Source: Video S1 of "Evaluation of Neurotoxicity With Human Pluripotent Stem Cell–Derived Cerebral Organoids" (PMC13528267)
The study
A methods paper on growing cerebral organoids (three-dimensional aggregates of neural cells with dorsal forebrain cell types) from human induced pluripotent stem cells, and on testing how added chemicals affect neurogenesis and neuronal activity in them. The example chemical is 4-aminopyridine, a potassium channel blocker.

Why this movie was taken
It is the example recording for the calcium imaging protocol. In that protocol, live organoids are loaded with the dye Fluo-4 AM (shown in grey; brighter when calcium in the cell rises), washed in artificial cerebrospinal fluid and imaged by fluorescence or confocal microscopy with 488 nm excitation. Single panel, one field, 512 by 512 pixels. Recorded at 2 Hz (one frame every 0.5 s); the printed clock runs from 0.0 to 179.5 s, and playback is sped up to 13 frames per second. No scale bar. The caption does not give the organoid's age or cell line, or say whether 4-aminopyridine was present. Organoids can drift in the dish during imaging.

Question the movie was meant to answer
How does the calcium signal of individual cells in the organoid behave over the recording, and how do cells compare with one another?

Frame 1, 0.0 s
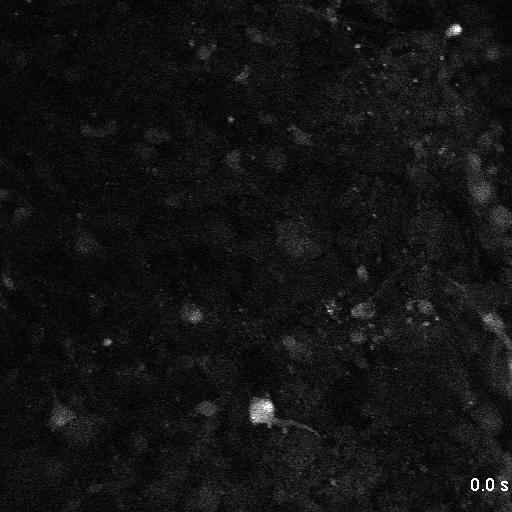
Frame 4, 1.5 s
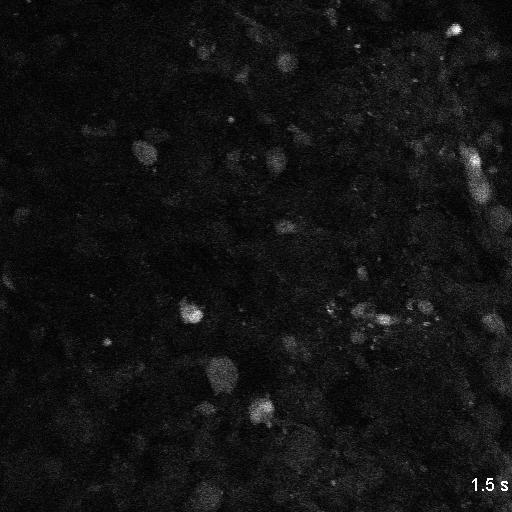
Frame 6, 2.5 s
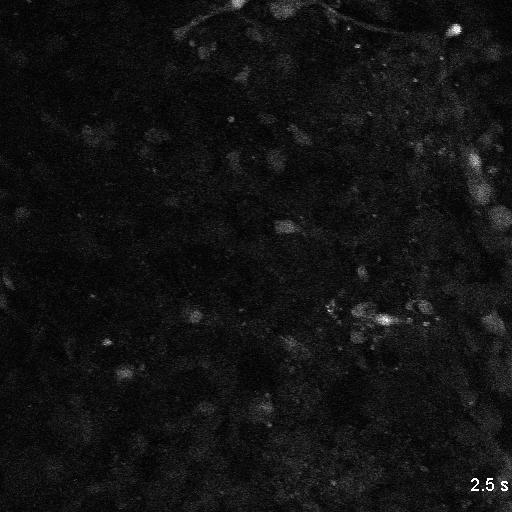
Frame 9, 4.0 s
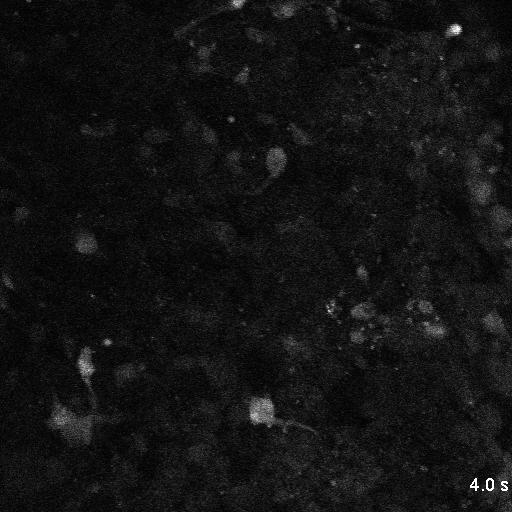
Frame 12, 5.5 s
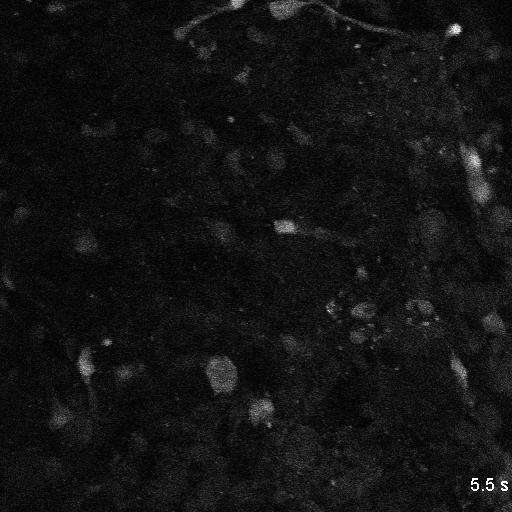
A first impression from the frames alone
Burst length appears to set the next silent gap. Read by eye from the kymograph, the pair's bursts vary in length, and longer bursts tend to be followed by longer gaps. The brief burst near 56 s is followed after about 5 s. The prolonged burst starting at 61 s is followed by a gap of about 7.5 s. The short burst near 96 s precedes a short gap, and the longer one near 100.5 s precedes a gap of about 7 s. The brief bursts at 166.5 and 171.5 s are again followed by gaps of about 5 s. The preceding gap seems to predict burst length less well, since the long 61 s burst came after an ordinary gap. This is how an intrinsic burster behaves when each burst builds an outward current or inactivates inward channels in proportion to its calcium load. The notes report slowing but not this rule. Exceptions exist: the gaps after about 145.5 and 157 s are longer than burst length predicts. These are visual estimates, not a fitted correlation.

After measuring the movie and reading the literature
Longer bursts may precede slightly longer pauses
In one rhythmically flashing spot of a human brain organoid, 31 burst-and-pause pairs show a weak tendency for longer calcium bursts to be followed by longer quiet periods, but the tendency depends on how it is measured and most other flashing spots do not show it.

Tests that could not be run come first: there is no second movie, no voltage recording and no channel blocker, so neither repetition nor mechanism can be tested. The claim concerns one site with 32 bursts and 31 burst-gap pairs.

A bright pair of touching bodies at the organoid's right edge bursts regularly, and every burst appears in both bodies. The first reader thought that longer bursts led to longer pauses. The quoted examples are correct as times from one burst start to the next, but such an interval contains the burst and so lengthens with it. For the upper spot, which dominates the kymograph, this accounts for most of the pattern: its interval correlation of 0.62 compares with 0.48 from a null that keeps the burst inside the interval, and before 144 s the slope is 1.10+-0.24, as expected if a constant rest begins when the burst ends.

The whole pair gives more support. Its half-maximum width predicts the true silent gap at r about 0.5, before 144 s, without the two long pauses, and in first differences, and its interval correlation of 0.68 exceeds the part-whole null of 0.24. Over the full record the preceding gap shows no relation to width. The stated refutation is therefore not met.

The effect is fragile. It explains 19-30% of the variance, fades at low thresholds, and has p=0.04 after correction for 28 measurement choices; the forward-backward difference has an interval that includes zero. Neither period before 144 s is significant alone, and leaving out the final brief bursts while keeping the long pauses gives r=0.30, p=0.059. Integrated signal predicts the pause less well, and peak height tends the other way, which does not favour a brake proportional to calcium load.

Two of 15 other spots show the rule, but those two flash together (r=0.91), leaving about one of 13 independent units. The adjacent cell often fires just after the pair in the later recording; this does not explain the rule, but shows that the pair may not be isolated.

The source paper presents the movie only as an example. Its text and captions do not mention the relation; its figure images and supplements could not be opened. The nearest opened work is a model in which adaptation built during bursts sets the silence, with a related result in breathing circuits. What remains new is only a possible cycle-by-cycle example at one organoid site.

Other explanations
1. Part-whole effect with constant recovery, plus chance and measurement choice, about 30%. For: upper spot slope 1.0-1.1, threshold dependence, subset losses. Against: whole-pair interval correlation exceeds the part-whole null. It explains most of the pattern seen by eye in the upper spot.
2. Shared input or network timing, about 12%. After 70 s the adjacent round cell fires within 0.8 s of the pair in 11 of 14 events, expected 3.4; it mostly follows. Against: its firing changes neither pair width nor gap. Other inputs are untested.
3. A change of state late in the movie (two long gaps with long bursts, then brief bursts with shorter gaps), about 8%. For: the strongest segment is 70-180 s, r=0.68. Against: r=0.48 without that period.
4. Imaging artefact: 0.5 s onset error adds about 0.05 to r(width, interval); clipping and drift are small. Unlikely.
One cell or two: the upper spot re-brightens near 64.5 s while the lower body decays, though widths correlate at 0.8. Unresolved; averaging the pair may mix two cells.

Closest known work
NEAREST OPENED: PMC5808224 (passages), a model of adaptive oscillatory neurons. Same: adaptation builds in the burst and decays in silence; more spike-driven adaptation gives longer interburst intervals. Differs: theory, network bursts, parameters compared rather than successive cycles; it also expects shorter recovery to shorten the next burst, not seen over the whole record here.
PMC5827754 (opened): mouse breathing network; sighs and larger bursts leave a larger AHP and longer refractory period. Same direction; differs in tissue, electrophysiology and manipulation.
PMC10444573 (opened passages): leech HN neurons; burst duration and interburst interval shorten together with pump current. Parameter change, not sequential correlation.
PMC1857824 (opened passages) and PMC6739638 (opened passages; Fluo-4 in organoid-derived human networks): no duration-gap rule in the passages returned.
Not opened, search only: PMC3908860, PMC7468258.
Left as new: only a possible cycle-by-cycle instance at one site in organoid tissue.

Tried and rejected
Integrated signal and peak as predictors: weaker or opposite. Undetrended area correlates with gaps both ways (shared drift). Fixed absolute threshold on the lower body gave r about 0 because amplitude rises strongly during the movie; replaced by per-burst thresholds, a choice made after seeing the data. Neighbour firing as cause: no effect. Clipping and sampling error: too small. Rule general to bursters: rejected, about 1 of 13 independent units. Correction to my earlier draft: the last brief bursts are not simply against the rule. Their gaps (3.8, 4.3 s) look ordinary but are 1.3-1.7 s below the quadratic trend, a trend pulled up by the two long gaps; without them (long gaps kept) r falls to 0.30. Upper-spot null has power about 0.7 for a slope of 1 and 0.34 for 0.5. A check printed nothing and was rerun as a check. Not possible here: voltage recording, channel blockers, replicate movies.

